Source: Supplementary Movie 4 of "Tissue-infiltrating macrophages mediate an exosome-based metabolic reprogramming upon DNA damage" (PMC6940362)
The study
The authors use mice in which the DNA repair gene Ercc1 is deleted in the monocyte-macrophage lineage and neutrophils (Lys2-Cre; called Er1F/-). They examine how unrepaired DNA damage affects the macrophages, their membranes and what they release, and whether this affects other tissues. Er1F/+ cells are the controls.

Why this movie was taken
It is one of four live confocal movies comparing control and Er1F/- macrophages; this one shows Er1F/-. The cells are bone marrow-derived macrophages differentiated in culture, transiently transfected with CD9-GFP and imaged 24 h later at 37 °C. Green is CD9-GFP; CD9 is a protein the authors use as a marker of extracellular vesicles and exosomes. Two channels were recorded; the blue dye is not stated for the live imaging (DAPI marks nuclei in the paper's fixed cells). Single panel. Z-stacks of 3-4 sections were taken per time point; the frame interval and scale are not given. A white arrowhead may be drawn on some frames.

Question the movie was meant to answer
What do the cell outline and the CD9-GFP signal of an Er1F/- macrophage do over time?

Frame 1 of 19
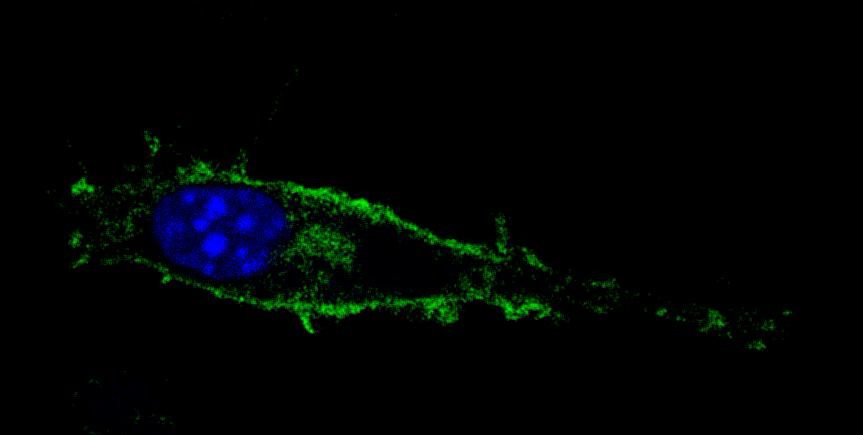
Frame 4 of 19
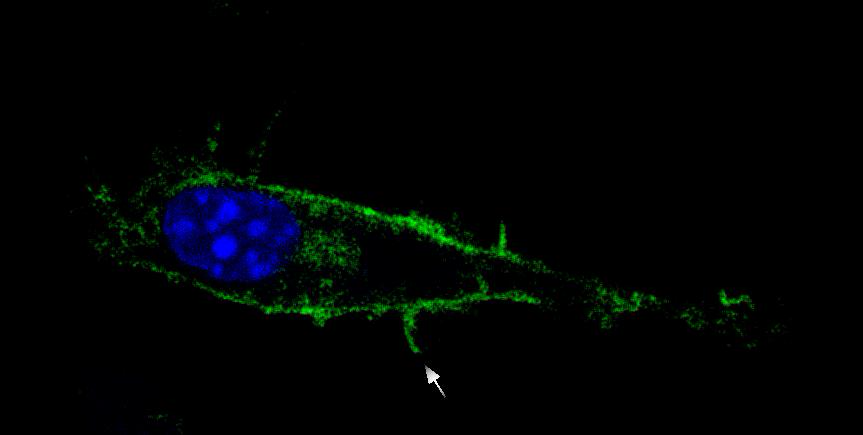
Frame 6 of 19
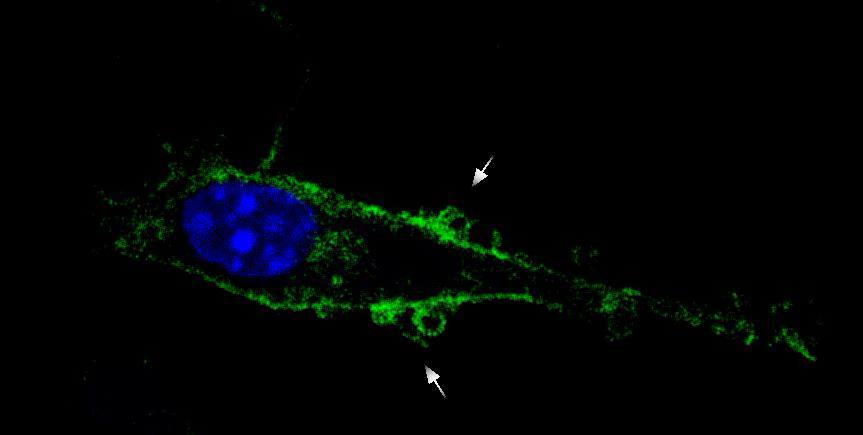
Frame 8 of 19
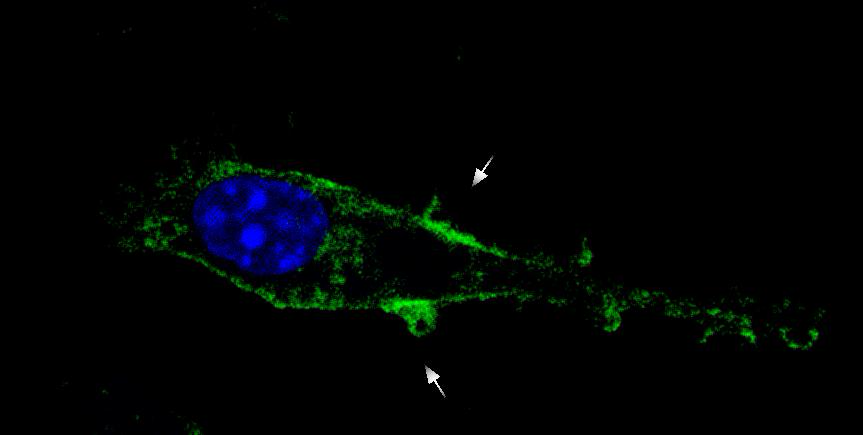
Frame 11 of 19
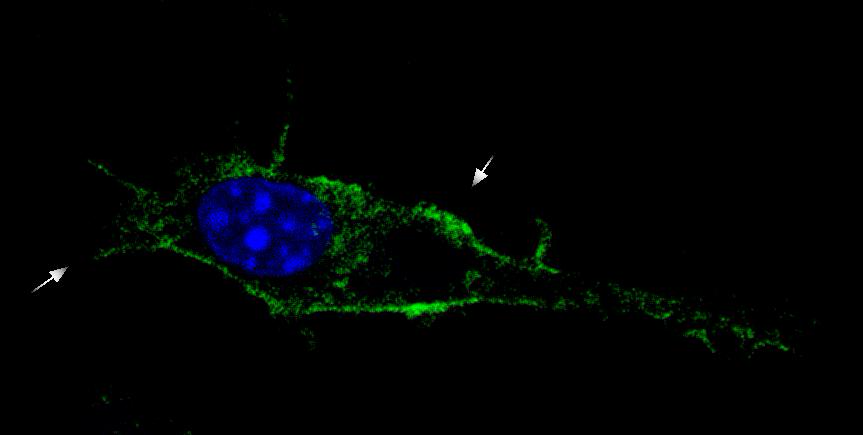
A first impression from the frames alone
The nucleus catches up with the perinuclear CD9 pool, which loses its compact form as the gap closes. In frame 1 the CD9 pool is a compact cloud separated from the nuclear edge. Both move toward the process, but the nucleus moves farther, so the gap to the pool's centre falls by roughly half by frames 6-7. From about frame 9 the pool is spread along the nuclear edge, and from about frames 10-11 some specks overlap that edge in projection. Nuclear movement slows at about the same time. If the pool marks the Golgi-centrosome region, the sequence resembles a nucleus drawn toward its centrosome by microtubule motors, as in neuronal nucleokinesis. It may alternatively be pushed from behind by contraction of the broad end. The notes record nuclear movement but not this relative movement or the pool's dispersal.

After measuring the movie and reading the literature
Nucleus closes on an internal membrane pool
In one of four filmed macrophages, a creeping DNA-repair-deficient cell, the nucleus moves up against a cloud of CD9-marked internal membrane within about three minutes; the cloud thins to a crescent and then travels on with the nucleus, probably an ordinary migration step whose driving force was not tested.

What was not tested comes first. The movie carries no label for centrosome, Golgi, microtubules or myosin, so the driving force cannot be determined, and the event is seen in 1 of 4 movies (one cell).

The movement itself is real. In this Er1F/- macrophage the nucleus shifts 63 px toward the long process, fastest between frames 5 and 6. The granular CD9 cloud in front of it moves about half as far during frames 1-8 (20 against 39 px), and block matching gives a similar ratio. The distance from the nuclear edge to the cloud's median falls from about 26 px in frames 2-4 to 13 px, a fall to 0.40-0.55 over 15 choices of strip. The still larger value in frame 1 drops before the nucleus has moved, so that part is not catch-up. Drift cannot make two objects in one frame move unequally, and nuclear sharpness is steady.

The nucleus then nearly stops at frames 9-11 and resumes, and pool and nucleus travel together 13-17 px apart. The cloud is squeezed into a crescent and some CD9 appears over the leading but not the trailing part of the nucleus, first at frame 6 and steadily from frame 11. The cloud also dims to about half, but pool share falls 15-28% in the other movies too, and a wider sector partly recovers. The "dispersal" is thus a gradual thinning, perhaps partly optical.

Rear CD9 signal moves forward before the nucleus at five thresholds (lead correlation 0.72-0.87), and the nuclear front blunts. This leans toward retraction of the broad end. Against it, the rear extends again while the nucleus still advances. Pulling by motors is not excluded.

None of the other three movies repeats it, but none could: control nuclei barely move, and in movie 3 the nucleus moves away from its pool, which follows. A link with DNA damage is unsupported.

The paper does not report it. Supplementary Fig. 6E prints this cell to show pseudopodia, and supplies about 17.8 px per micrometre and 20 s per frame; the gap closes by about 1 micrometre. The nearest known case is the neuron whose nucleus follows its Golgi; glioma cells show flexible nucleus-centrosome spacing. All that is left as new is one macrophage doing something similar, with an unidentified pool. It is best read as an ordinary migration step.

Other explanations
1. Nucleus drawn by microtubule motors to a centrosome in the pool (about 20%). For: direction, closure, then joint movement at fixed spacing. Against: pool identity unknown; rear signal leads; no pointed nuclear front. Not excluded.
2. Pool dimming partly optical (about 50% as a contributor; under 10% for the whole finding). For: only 3-4 sections; upper cortex turns from line to sheet from about frame 9; overlap with the nucleus is too small to hold the lost signal; 15-28% loss of pool share also in the other movies. Against as the cause of the movement: chromatin sharpness steady at 0.039-0.045.
3. Stage drift: excluded for relative movement, since nucleus and pool move unequally in the same frames.
4. Golgi dispersal from DNA damage (under 5% for this change). CD9 is not a Golgi marker here; thinning accompanies nuclear approach; the other Er1F/- cell does not show it.
5. Bleaching or display scaling: rejected for the gap, which depends on position; only partly excluded for the dimming.

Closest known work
Nearest: PMC4289176 (opened in passages): granule neurons; Golgi enters the leading process and the nucleus follows. Same: nucleus closes on a pool ahead of it. Differs: neurons, labelled Golgi, and the Golgi advances first; no such advance is seen here.
PMC3972233 (opened in passages): glioma cells; nucleus and centrosome strongly but flexibly coupled; dynein drives C6, actomyosin drives U87. Differs: labels, inhibitors, hours-long oscillation.
PMC12307229 (opened in passages): dendritic cells place centrosome and organelles ahead of the nucleus in dense surroundings. Differs: confinement; gap closure not described in the passages read.
PMC12135376 (opened in passages): ninein isoforms and Golgi positioning in macrophages; no nuclear catch-up in those passages.
PMC9179490 (not opened, abstract opening only): Dictyostelium centrosome mostly behind the nucleus.
Left as new: only that one filmed macrophage shows such a step relative to a CD9 pool. No live macrophage report was found in searches 20-22, 27, 28, 33, 34.

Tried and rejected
The first pool segmentation was contaminated by cortex and ruffles from frame 6 (centroid jumps to 354-395 px) and was discarded. The wide angular sector includes lower cortex; its far signal falls 169 to 57 by frame 7 and partly returns to 116 by frame 18, and its mean distance returns from 30 to 42 px, so lasting dispersal is not claimed. The brightest-region centroid fails in the main movie; replaced by the common measure in a check, which also detects no change in the three other movies. Rear-edge threshold 12 in a check was spoiled by a missing value and redone in a check. A genotype link was rejected: 1 of 2 Er1F/- and 0 of 2 control cells, with no control nucleus in comparable movement.

